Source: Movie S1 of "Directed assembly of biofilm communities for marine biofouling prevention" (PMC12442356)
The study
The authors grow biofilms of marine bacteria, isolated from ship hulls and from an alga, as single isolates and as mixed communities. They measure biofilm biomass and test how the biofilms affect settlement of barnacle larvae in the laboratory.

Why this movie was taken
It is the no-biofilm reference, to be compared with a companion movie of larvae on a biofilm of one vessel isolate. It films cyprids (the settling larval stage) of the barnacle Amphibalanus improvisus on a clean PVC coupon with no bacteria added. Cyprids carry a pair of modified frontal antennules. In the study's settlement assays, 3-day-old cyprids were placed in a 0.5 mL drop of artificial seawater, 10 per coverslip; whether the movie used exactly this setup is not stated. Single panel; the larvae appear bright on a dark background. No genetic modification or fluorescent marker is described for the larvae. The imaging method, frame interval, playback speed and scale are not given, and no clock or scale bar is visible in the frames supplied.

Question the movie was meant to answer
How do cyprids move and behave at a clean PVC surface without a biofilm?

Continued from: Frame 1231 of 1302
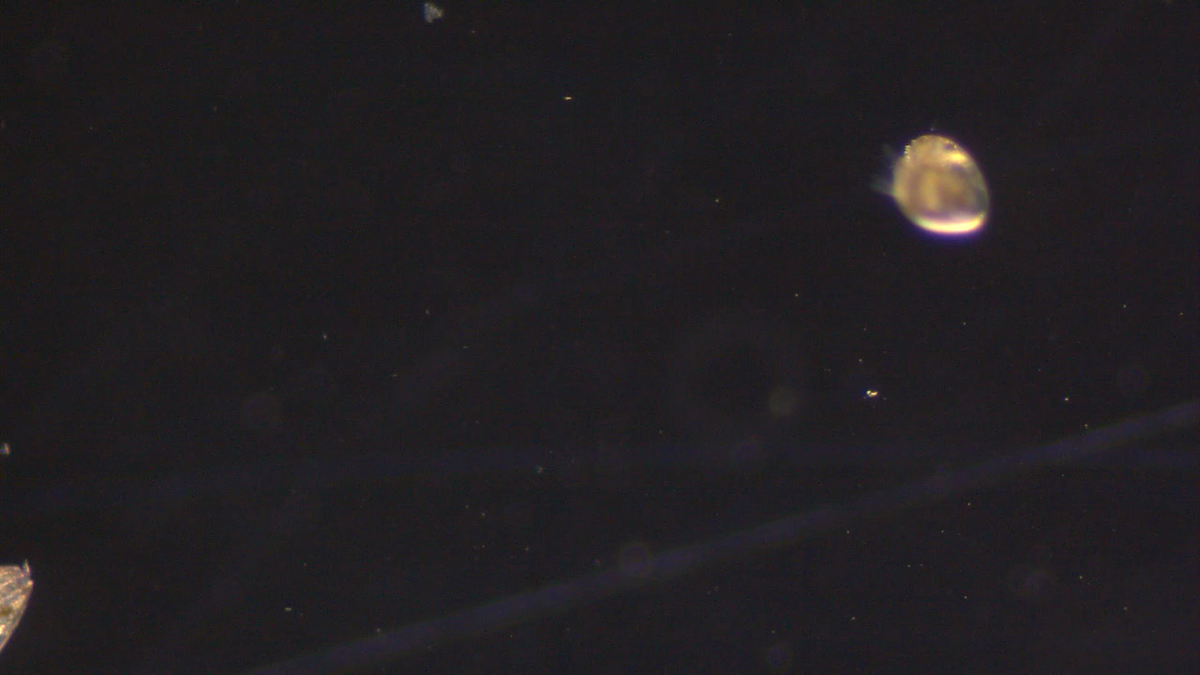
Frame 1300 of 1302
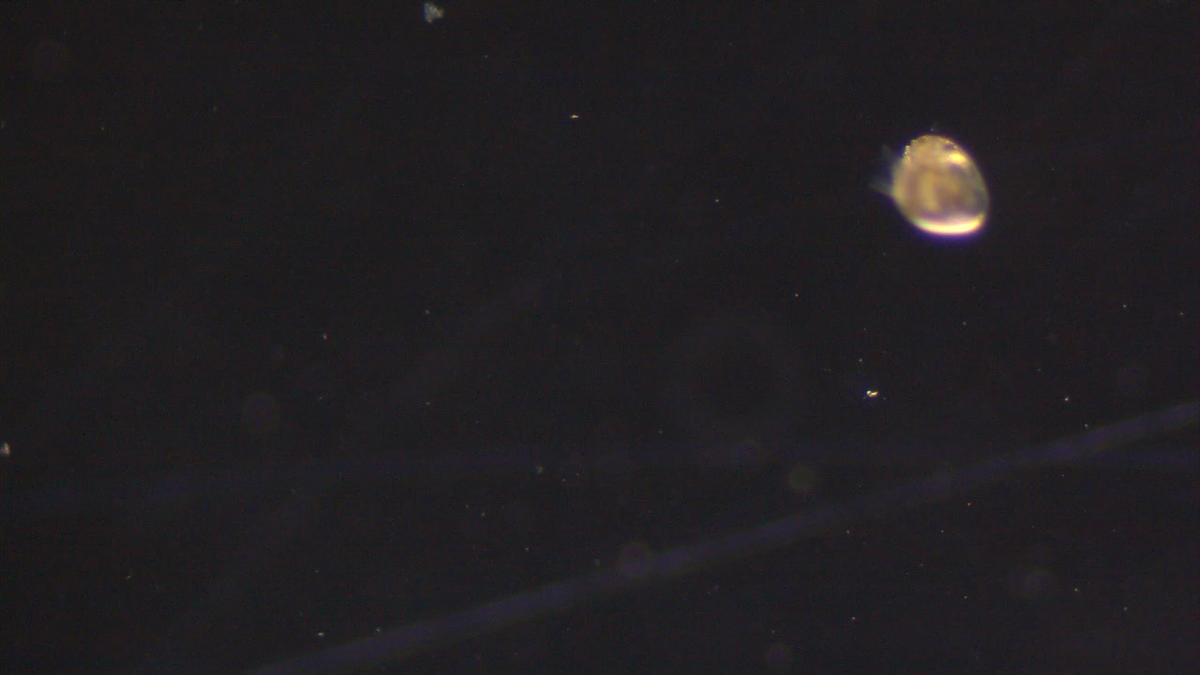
The visiting cyprid is gone by the first sample and does not return, so its visit to this bare plastic also ended without settlement in view. The third larva remains, tipped up and nearly fixed. Its setal tuft narrows to a blade, the body rocks slightly, and the tuft spreads again and then holds. This is probably a brief repositioning of the thoracic limbs; without haze or travel, it does not look like a swimming stroke.

Several suspended particles, some far from the larva, drift slowly and steadily in roughly the same direction, with no visible change as the tuft moves. That suggests a background current. It differs from the fast, fading rush that began with the swimmer's take-off and ran another way, so the wake remains the likely cause of that one. The third larva does not drift with the current, which favours an antennular hold, though depth may differ.

As the movie closes, no larva shows visible metamorphosis. This one's long stay could be temporary adhesion or the start of permanent attachment. In Amphibalanus amphitrite, a newly cemented cyprid still moves its whole body like an explorer (PMC3364257), so its rocking does not rule cement out, and cement would not be visible here.

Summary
The cyprid must find a permanent site on stored reserves, so it needs a hold it can undo. In barnacle cyprids generally, antennular discs grip with temporary adhesive while setae sample the surface, and thoracic limbs drive swimming. Here one larva used this toolkit on bare PVC for most of the movie. From frame 1 to about 1018 it reached, probably gripped, pivoted, let go and made short moves, usually of about half a body length, at times with its limb setae beating. Displacements around 595–634 were largely view shifts. By 1021 it swam off in a burst that threw a drifting particle along in its wake, and was not recognisably seen again. Two others mostly stayed put. One at the edge pivoted at the same spot up to about 589, after an early turn away and back. A third, in view from about 595, alternated between lying flat and tipping up around antennule tips that stayed in place, and beat its limbs near 727 and 1138 without leaving. Passing cyprids swam in bursts near 883–916 and 943–961, and another probed and left between about 1189 and 1231. No larva visibly metamorphosed.

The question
On clean PVC, cyprids explored actively. They alternated antennular probing and probable temporary holds with pivoting, short advances and swimming departures. Antennules reach ahead in frame 1, the body pitches with its setal brush out in 838, and a larva swims away in 1021. Pivoting on a fixed head end matches what other work calls inspection (PMC5378130). The movie answers the question partly: the behavioural repertoire is clear, but few larvae appear, they enter and leave view, and without a scale or clock, speeds and step rates cannot be measured. Adhesion is inferred and final settlement is not shown. In the companion movie, a single cyprid on the biofilm also pivots within a small area and is gone before the end, so these two clips alone do not show an effect of lacking a biofilm.

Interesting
First, the third larva kept its antennule tips in place while tipping, during a visitor's contact near 898–916 and through a vigorous limb beat near 1138. Limb beating may test or help break the antennular grip. The fixed position is clear; the function is a guess. High-speed side views with interference imaging of the discs could test it.

Second, larvae behaved differently on the same plastic: one roamed, two mostly stayed, others passed through. This could reflect individual readiness to settle, local texture or the start of permanent attachment; newly cemented cyprids of a related species still move their bodies (PMC3364257), so pivoting does not exclude it. The contrast is clear but rests on few animals. Longer tracking of many larvae, followed by gentle rinsing and cement staining, would separate these.

Third, the searcher shuttled between two contact spots (about 199–283), and cyprids met near 898–916 and 952. Footprint proteins might draw larvae back, but chance or limited movement could explain this. Confidence is low. Footprint staining matched to tracks, compared with randomised paths and solitary larvae, would test it.

